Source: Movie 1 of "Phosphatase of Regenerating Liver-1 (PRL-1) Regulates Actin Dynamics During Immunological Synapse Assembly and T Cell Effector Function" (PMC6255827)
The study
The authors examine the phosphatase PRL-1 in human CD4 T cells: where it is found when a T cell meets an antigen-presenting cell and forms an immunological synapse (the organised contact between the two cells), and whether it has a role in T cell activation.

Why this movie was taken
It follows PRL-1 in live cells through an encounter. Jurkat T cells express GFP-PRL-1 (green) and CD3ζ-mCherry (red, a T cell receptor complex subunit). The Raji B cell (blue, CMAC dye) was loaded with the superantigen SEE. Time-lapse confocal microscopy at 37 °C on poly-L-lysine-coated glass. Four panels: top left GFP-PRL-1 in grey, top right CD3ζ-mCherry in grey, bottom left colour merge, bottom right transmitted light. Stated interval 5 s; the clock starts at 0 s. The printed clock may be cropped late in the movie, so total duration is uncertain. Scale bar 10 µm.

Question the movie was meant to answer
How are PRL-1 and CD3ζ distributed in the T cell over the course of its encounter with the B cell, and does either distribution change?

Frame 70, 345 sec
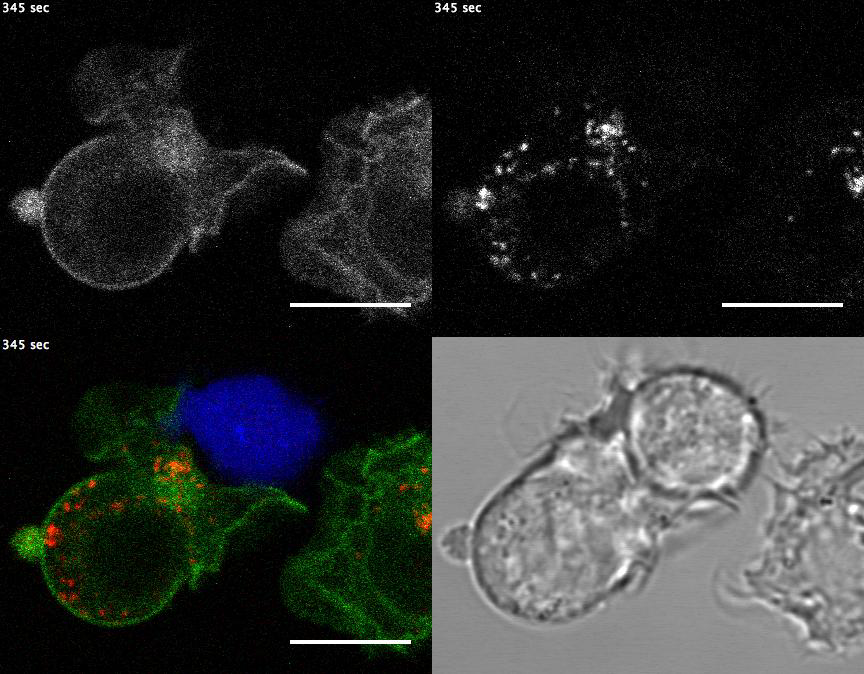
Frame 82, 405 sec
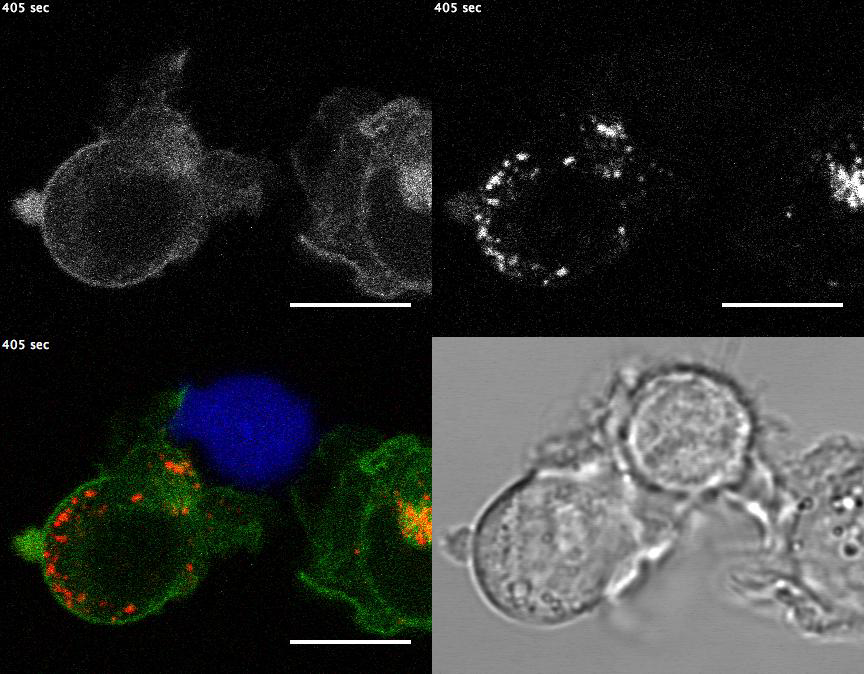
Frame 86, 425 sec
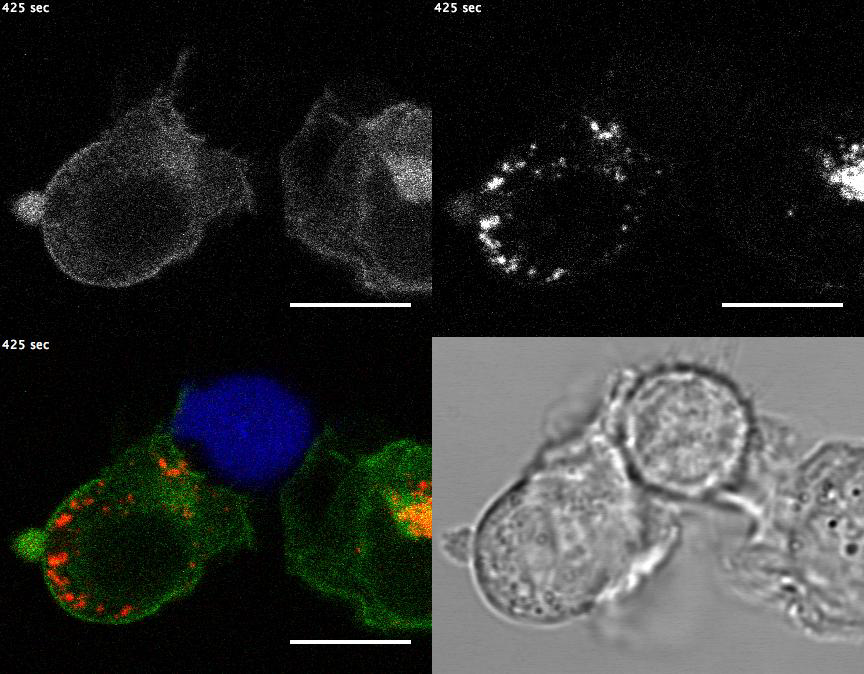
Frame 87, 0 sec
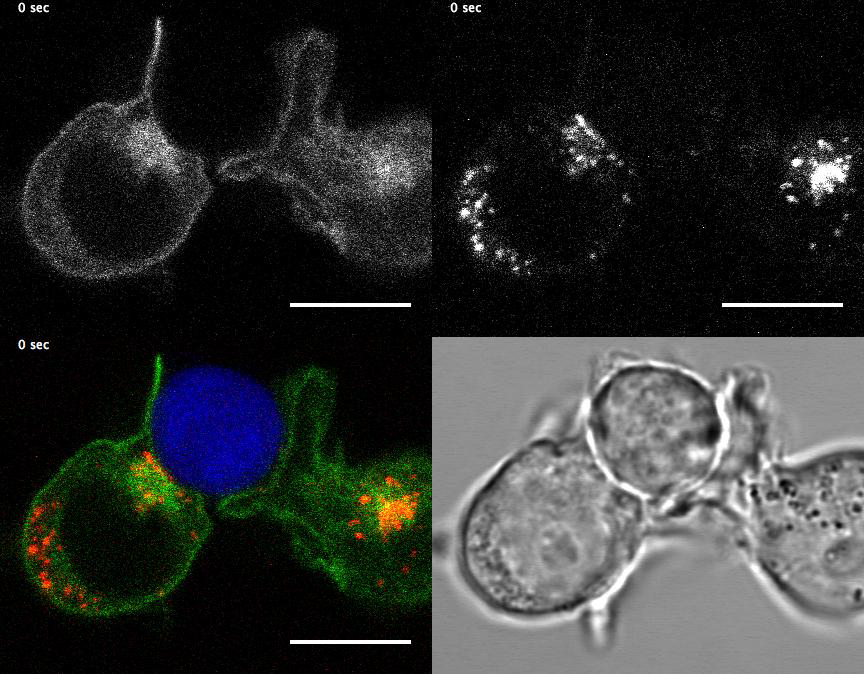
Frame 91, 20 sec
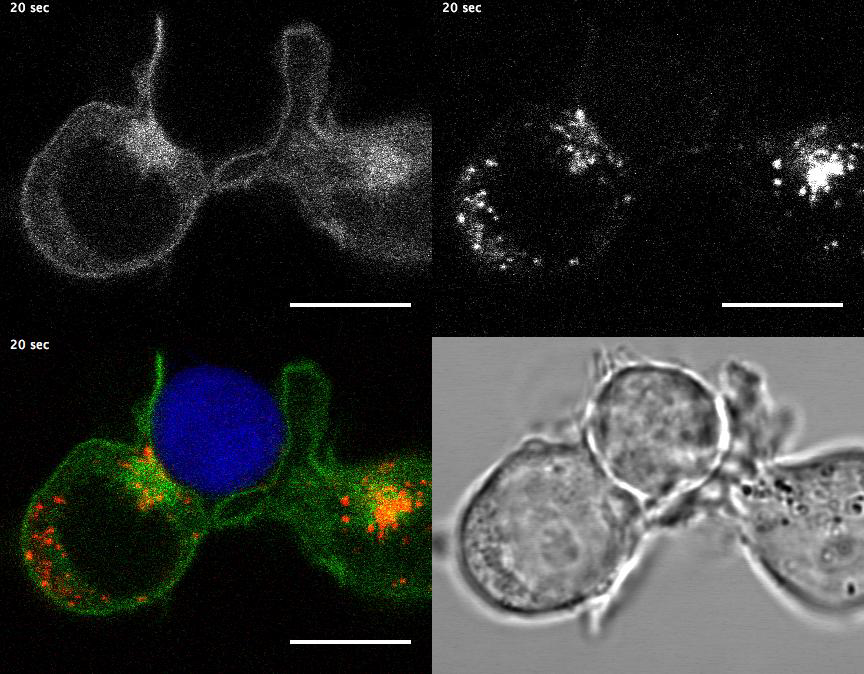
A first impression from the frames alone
CD3ζ returns to (or appears at) the far pole while the PRL-1 pool stays at the synapse. Frames: PRL-1 haze and CD3ζ puncta travel to the contact together (100-225 s). From about 325 s CD3ζ puncta brighten and gather into a crescent under the far membrane; by 425 s this holds more than half of the spot signal, yet the PRL-1 pool does not go back. The crescent is still there after the clock restarts, when the PRL-1 pool is compact at the contact. Established: receptor subunits occupy several vesicle populations and can be internalised outside a synapse. Inference: the shared pool may be only one of two CD3ζ populations, the second lacking PRL-1 and either excluded from or sent away from the synapse. A drifting focal plane is the main rival, but persistence in the probably different plane after the restart slightly favours a real crescent.

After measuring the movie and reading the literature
Some receptor vesicles stay at the far side
In one of two T cells examined, a group of receptor-carrying spots stayed on the side away from the B cell while the main vesicle store moved to the contact, and later showed as a bright crescent there; no clear traffic back from the contact was found, and a drift in focus may explain part of the brightening.

Limits first. The crescent was found in 1 of 2 T cells whose far side could be examined: present in Movie 1, absent in Movie 2, where the far share is 0.12-0.26. There is one optical plane and no surface or Rab label, so cause and mechanism are untested.

When a T cell meets an antigen-bearing B cell, its centrosome and recycling vesicles swing to the contact. In Movie 1 the PRL-1 pool crosses from the far side to the contact in roughly frames 20-38 and stays. The first reader noticed that not all CD3ζ follows, and that late in the movie a crescent of CD3ζ spots lies under the opposite membrane.

The crescent is real in the pixels. The far third holds 0.30 of the segmented CD3ζ signal in frames 20-34 and 0.50 in 77-91. It is present on both sides of the clock restart, where framing and plane change.

"Returns" is not supported. The far side never emptied, and it held 0.45-0.48 at frames 4-7. Between frames 66-76 and 77-86 spot number is flat (17.5, 18.2) while median strength rises from 72 to 109; the front loses 5k units and the far side gains 32k. A linker that detects the known journey toward the contact (2-3 tracks) finds no mid-line crossing in frames 46-86 at the same limits. It recovered 5 of 8 planted slow travellers and 0 of 8 fast ones, and wider links give a few ambiguous crossings in both directions. Fast return therefore remains open. Meanwhile both cell outlines shrink and blue and front green dim, so focus or shape change probably adds to the brightening.

"Lacking PRL-1" is not supported either. Far spots show local green excess (7.2±1.2). Late in the movie they carry about half as much per unit red as front spots (0.058 against 0.102), but early the order was reversed (0.167 against 0.114), and bleed-through was not controlled.

My reading is that some CD3ζ vesicles stayed behind when the pool polarised. Crowding by the nucleus is not supported, because it did not move backwards.

The paper prints the crescent in Figure 4A without marking it; the text I read describes only delivery to the synapse. CD3 at the "antisynapse" is already mentioned for this cell pair in PMC2211399. Z-stacks with surface CD3 and Rab labels, with and without SEE, would decide it.

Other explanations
1. Focal drift or cell rolling alone brings a pre-existing crescent into view (about 22%). For: coupled changes in B cell, T-cell radius and front PRL-1; total spot signal rises from about 160k (frame 67) to 197k (82), so material enters the plane or sharpens. Against only its strongest form (no crescent at all): the crescent remains when the plane has evidently changed (B-cell area 10000 to 12700, bleb gone). This does not show when it formed.
2. Return from the synapse or directed transport to the far pole (about 9%). For: timing; a chain of spots along the nuclear rim in frames 60-66; one track into the far third at the 14 px limit and three at 25 px. Against: no mid-line crossing at 8 or 14 px while the opposite journey is detected; front loses far less than far gains.
3. New internalisation or clustering at the far pole, like the published antisynaptic CD3 (about 9%). For: bright, partly merged spots under the membrane. Against: spot number does not rise. No surface label, so not testable here.
Separate claim, vesicles "lacking PRL-1": not supported. Far spots carry a local green excess of 7.2±1.2 over same-radius controls (19%; frames 74-86), front 9.4±1.1 (19%). Per unit red they carry less: 0.058 against 0.102, and 0.055 against 0.182 after the restart; but in frames 1-37 the far ratio was the higher one (0.167 against 0.114; 0.115 against 0.069). Red-to-green bleed-through and display saturation were not controlled.

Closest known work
PMC2211399 (passages opened), the nearest: Jurkat with superantigen-loaded Raji; a membrane ZAP-70 biosensor accumulates and is active at the synapse and the opposite "antisynapse", and the authors say CD3 and PIP3 had been seen there before (citing Revy 2001 and Costello 2002; not opened). Same: cell pair, two poles, CD3 stated. Left as new: CD3ζ vesicles kept at the far side while the PRL-1 pool goes to the contact, in one cell.
PMC5913236 (passages opened): TCRζ-mCherry in Jurkat/SEE-Raji; distal membrane used as normaliser. No far vesicle pool in what I read.
PMC10480498 (passages opened): CD3ζ recruitment as proximal/distal ratio with SEE. No distal vesicle pool in what I read.
PMC6616304 (review, passages opened): distinct endosomal subpopulations deliver TCR, Lck and LAT; not two spatial CD3ζ pools.
PMC4838898 (passages opened): CD3ζ vesicles at an activating surface by TIRF; the passages I read do not cover a far pole.
PMC6763463, PMC7177812 (passages opened): TCR recycling; PRL-3 with CD3ζ at the polarised compartment. No far pool in what I read.

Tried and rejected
Slow in-plane return from the synapse: no mid-line crossing with a linker that does detect the opposite journey, and the intensity balance does not fit; fast return stays open. PRL-1-free vesicles: rejected by the local green excess. Far spots as the transmitted-light granules: correlation weak and unstable (-0.14 to 0.35), not concluded. Crowding by the nucleus: its axial position stays near -20 to -30 px from frame 25 to 85, so not supported. A ring-based green measure (5.1 far, 6.2 front, frames 77-86) is biased by the membrane and was replaced by same-radius controls. One tracking-control run returned no output and was rerun smaller. The paper was consulted in the first batch of calls, earlier than instructed.

